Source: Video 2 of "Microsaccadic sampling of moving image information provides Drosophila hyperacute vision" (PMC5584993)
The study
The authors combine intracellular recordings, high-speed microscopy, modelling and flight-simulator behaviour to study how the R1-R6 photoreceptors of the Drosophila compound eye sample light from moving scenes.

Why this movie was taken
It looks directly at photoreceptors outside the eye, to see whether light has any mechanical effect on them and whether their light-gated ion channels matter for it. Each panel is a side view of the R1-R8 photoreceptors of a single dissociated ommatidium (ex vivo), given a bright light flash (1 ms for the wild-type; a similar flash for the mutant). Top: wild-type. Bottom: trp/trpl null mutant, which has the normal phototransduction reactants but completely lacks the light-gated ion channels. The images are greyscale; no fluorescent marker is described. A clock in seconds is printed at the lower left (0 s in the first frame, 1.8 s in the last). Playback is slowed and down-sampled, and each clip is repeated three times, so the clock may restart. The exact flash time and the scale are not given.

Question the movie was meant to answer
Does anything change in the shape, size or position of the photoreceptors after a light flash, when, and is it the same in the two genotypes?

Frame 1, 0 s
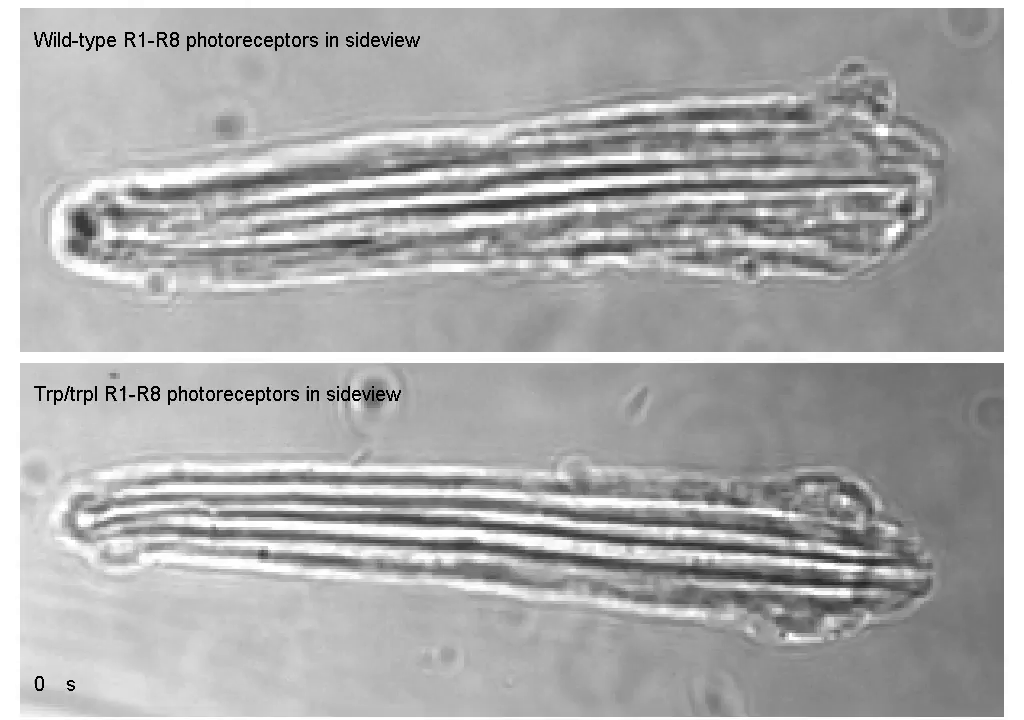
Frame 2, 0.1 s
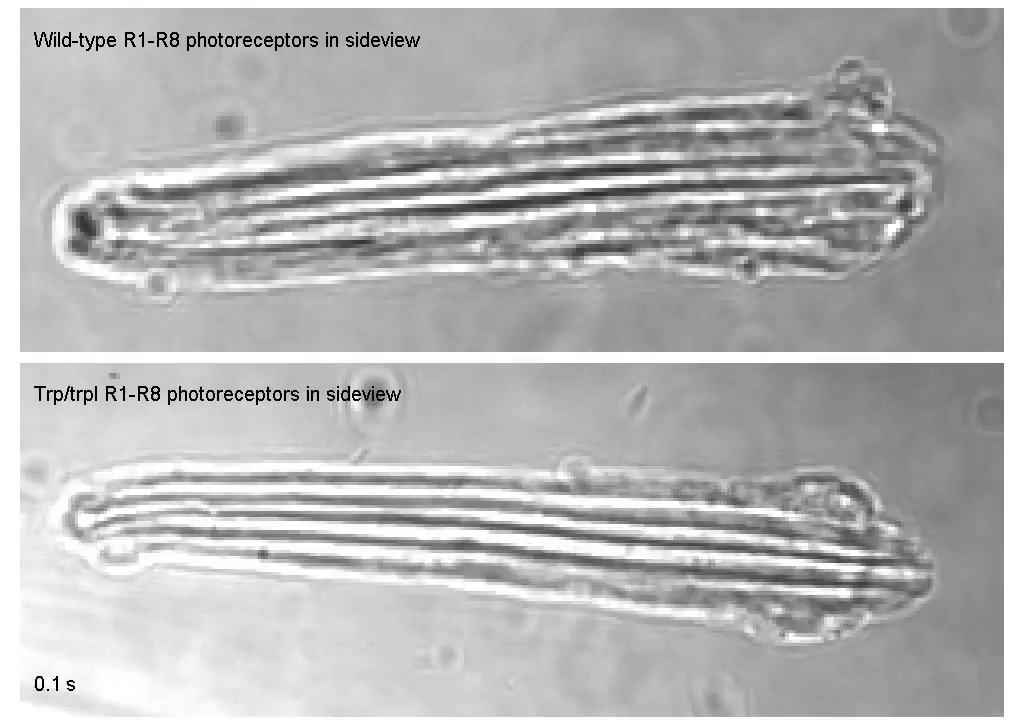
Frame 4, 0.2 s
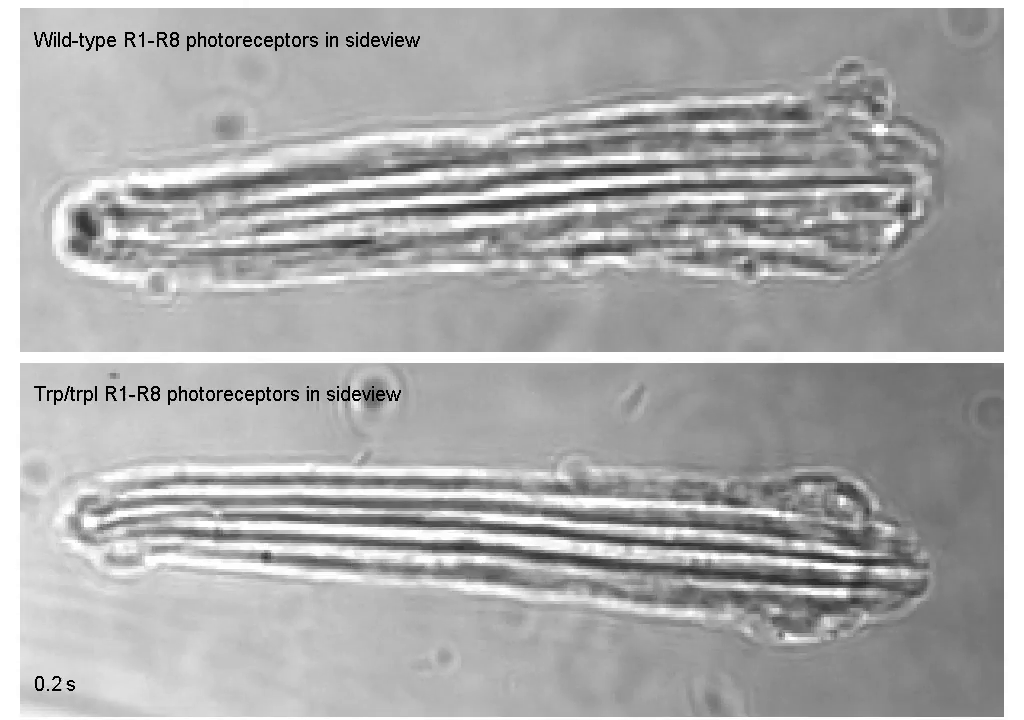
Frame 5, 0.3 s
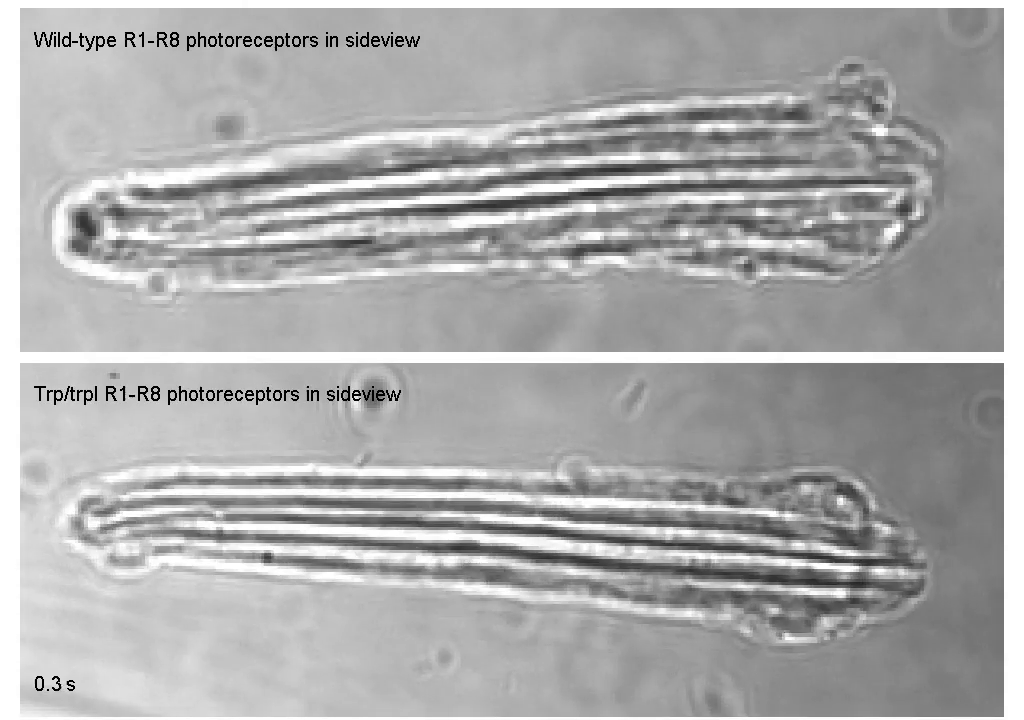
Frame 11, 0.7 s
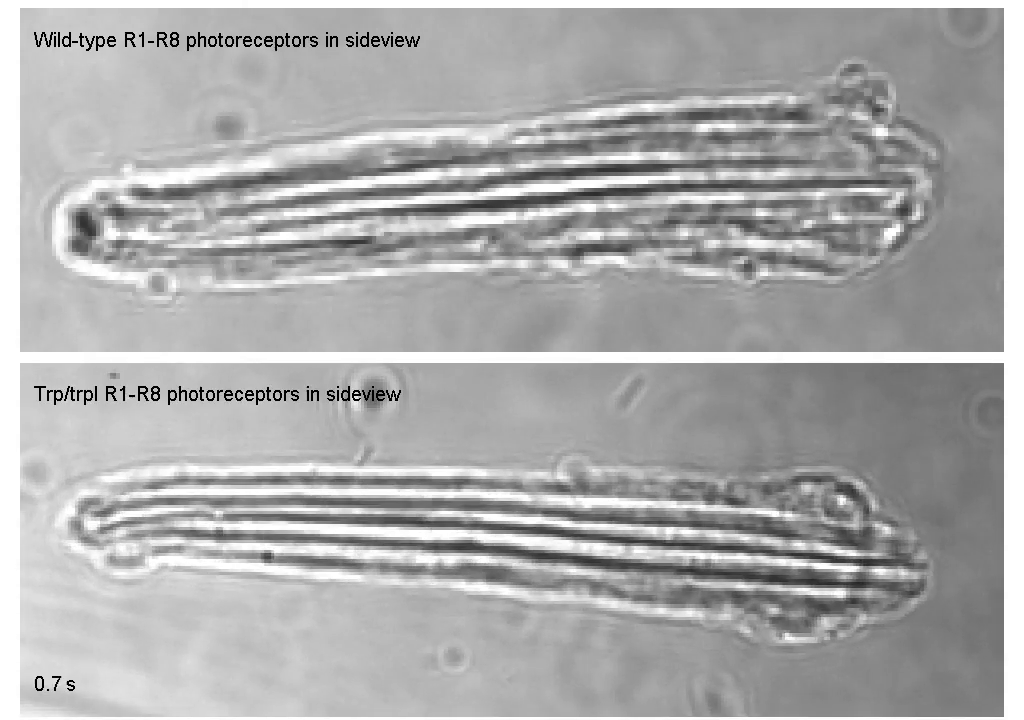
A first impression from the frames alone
Photoreceptors without light-gated channels contract about four times more than wild-type cells. Seen in frames: the trp/trpl bundle shortens by up to about 1.7% of its length. The wild-type bundle shortens by about 0.4%. In each, both ends move inward while debris stays put. Established knowledge: trp/trpl cells keep rhodopsin, Gq and PLC but lack the light-gated current, and Ca2+ entering through these channels normally restrains PLC. Inference: contraction starts upstream of channel opening, probably with PIP2 cleavage shrinking the microvilli, and Ca2+ feedback may normally limit it. The size difference is weakly supported, with one bundle per genotype and flashes that may differ.

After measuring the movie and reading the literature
Photoreceptors without light channels shrink more after light
After a flash, one bundle of fly photoreceptors lacking its light-gated channels shortened about three to four times more than one normal bundle; the paper plots a similar but twofold difference, and earlier work had already reported and explained stronger contraction in this mutant.

The tests that would show why the bundles differ cannot be run on this movie: matched flashes, more bundles, an unflashed control and PLC-null cells are all missing. What can be said is that 1 of 1 trp/trpl bundles shortened more than 1 of 1 wild-type bundles.

That much is clear. Tracking landmarks at the two ends, the mutant loses up to 1.86% of its length and the wild-type up to 0.50%. A whole-bundle fit gives 1.63% and 0.45%. Across all landmark pairings the peak ratio runs from 2.8 to 4.6, median 3.6. Known strains imposed on the first frame were recovered accurately, and both ends moved inward.

Several measurements weaken the comparison. The flash brightens only the mutant panel. Wild-type has made most of its movement by the first new frame, so its resting length rests on one frame, and its right end also swings sideways. My first debris controls overlapped the printed label; on clean patches compact debris is still to about 0.5 px in the mutant and 0.8 px in wild-type, while two mutant debris items drift freely. Wild-type landmarks disagree on recovery: four pairs hold and two relax.

The paper already plots the difference. Appendix 7-figure 10 uses this mutant bundle and gives about 1.76 um against about 0.86 um for wild-type, one bar each without error bars. That is twofold. At a shared scale the wild-type movie shows only about 0.46 um; the bar may come from another bundle, or the movie may miss part of the response. The Appendix 7 prose was not readable.

The mechanism is inferred from other work. Contraction fails without PLC. Losing Ca2+ influx makes PIP2 about a thousandfold more sensitive to depletion in trpl;trp. The nearest paper, PMC5472182, states that photomechanical contractions are greatly enhanced in trpl;trp for this reason, citing Hardie and Franze 2012, which I could not open.

Evidence in living flies is mixed. Five trp/trpl flies peak at about 0.45-1.4 um sideways, averaging near 0.8 um by eye, against a wild-type mean near 0.4 um. X-ray imaging found the maximal trp;trpl contraction comparable to wild-type. Feedback may change sensitivity more than the ceiling (inference).

I judge the observation confirmed for these two bundles, upstream PLC-driven contraction very likely from published work, and Ca2+ feedback a probable but untested cause of the difference here. Little is left as new.

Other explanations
Not mutually exclusive; likelihoods are as contributors.

1. Unequal light or dark adaptation, about 35%. For: the flash is visible only in the mutant panel; the caption says only "similar" flash and that the mutant needs about 5 min of dark adaptation. Against: mean wild-type movement in vivo saturates at bright flashes, and a 1 ms flash could fall between down-sampled frames. Cannot be tested here.

2. Wild-type contraction underestimated because frame 1 is not a rested baseline or the peak was lost to down-sampling, about 35%. For: wild-type motion is mostly complete in the first new frame, and the plotted wild-type bar (about 0.86 um) exceeds the roughly 0.46 um I infer at the mutant's scale. Against: that scaling assumes equal magnification, and the bar may come from another bundle.

3. Bundle-to-bundle variation (damage, adhesion, axial tilt), about 40%. For: n = 1 each; in vivo peaks vary about threefold among five trp/trpl flies and widely among wild-type flies.

4. Stage drift or focus change. Against: both ends move inward and compact text-free debris is nearly still. About 2% for the mutant; about 7% for wild-type, where debris scatter reaches 0.8 px.

5. Osmotic swelling from ion influx opposing contraction in wild-type. Not tested here; about 5%.

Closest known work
Nearest opened paper: PMC5472182 (passages). It states that PLC-induced photomechanical contractions are greatly enhanced in trpl;trp, through loss of Ca2+- and PKC-dependent PLC inhibition, citing Hardie and Franze 2012. Same effect and same explanation. What is left here is only whole-bundle strain values from one bundle per genotype, and the source paper already plots those lengths.
PMC4712823 (opened; passages): PIP2 reporters in trp and trpl;trp, a form of the test the reader proposed; lipid rather than length.
PMC8944591 (opened; passages): norpA abolishes contraction; trp;trpl contracts in vivo with a maximum comparable to wild-type. Agrees on mechanism, differs on size.
PMC8945425 (opened; passages): review of Hardie and Franze 2012; contraction needs PLC, not TRP/TRPL.
PMC5584993 (opened): the source paper; plots about twofold.
PMC5556158 and PMC10770611 (opened): no genotype comparison of contraction in the passages found.
Hardie and Franze 2012 (Science) was not found in the searches and was not read directly.

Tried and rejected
Rigid cross-correlation in windows along the bundle under-reports lengthwise motion mid-bundle, where the stripes give no axial landmark; replaced by landmark and affine fits, the landmark fits being checked against imposed strains. My first mutant debris controls (debrisTop, bg text, bg385) overlapped the printed label, and the first wild-type debris box missed most of the debris; both were discarded and redone on text-free patches. Of the redone patches, the mutant corner stripe was misfitted in the flash frame (R2 0.66) and is not relied on. Treating the three repeats as replicates was rejected: frames recur. A genotype difference in recovery was weakened when wild-type landmarks disagreed. Videos 3 and 4 carry no trp/trpl label and no length measure.

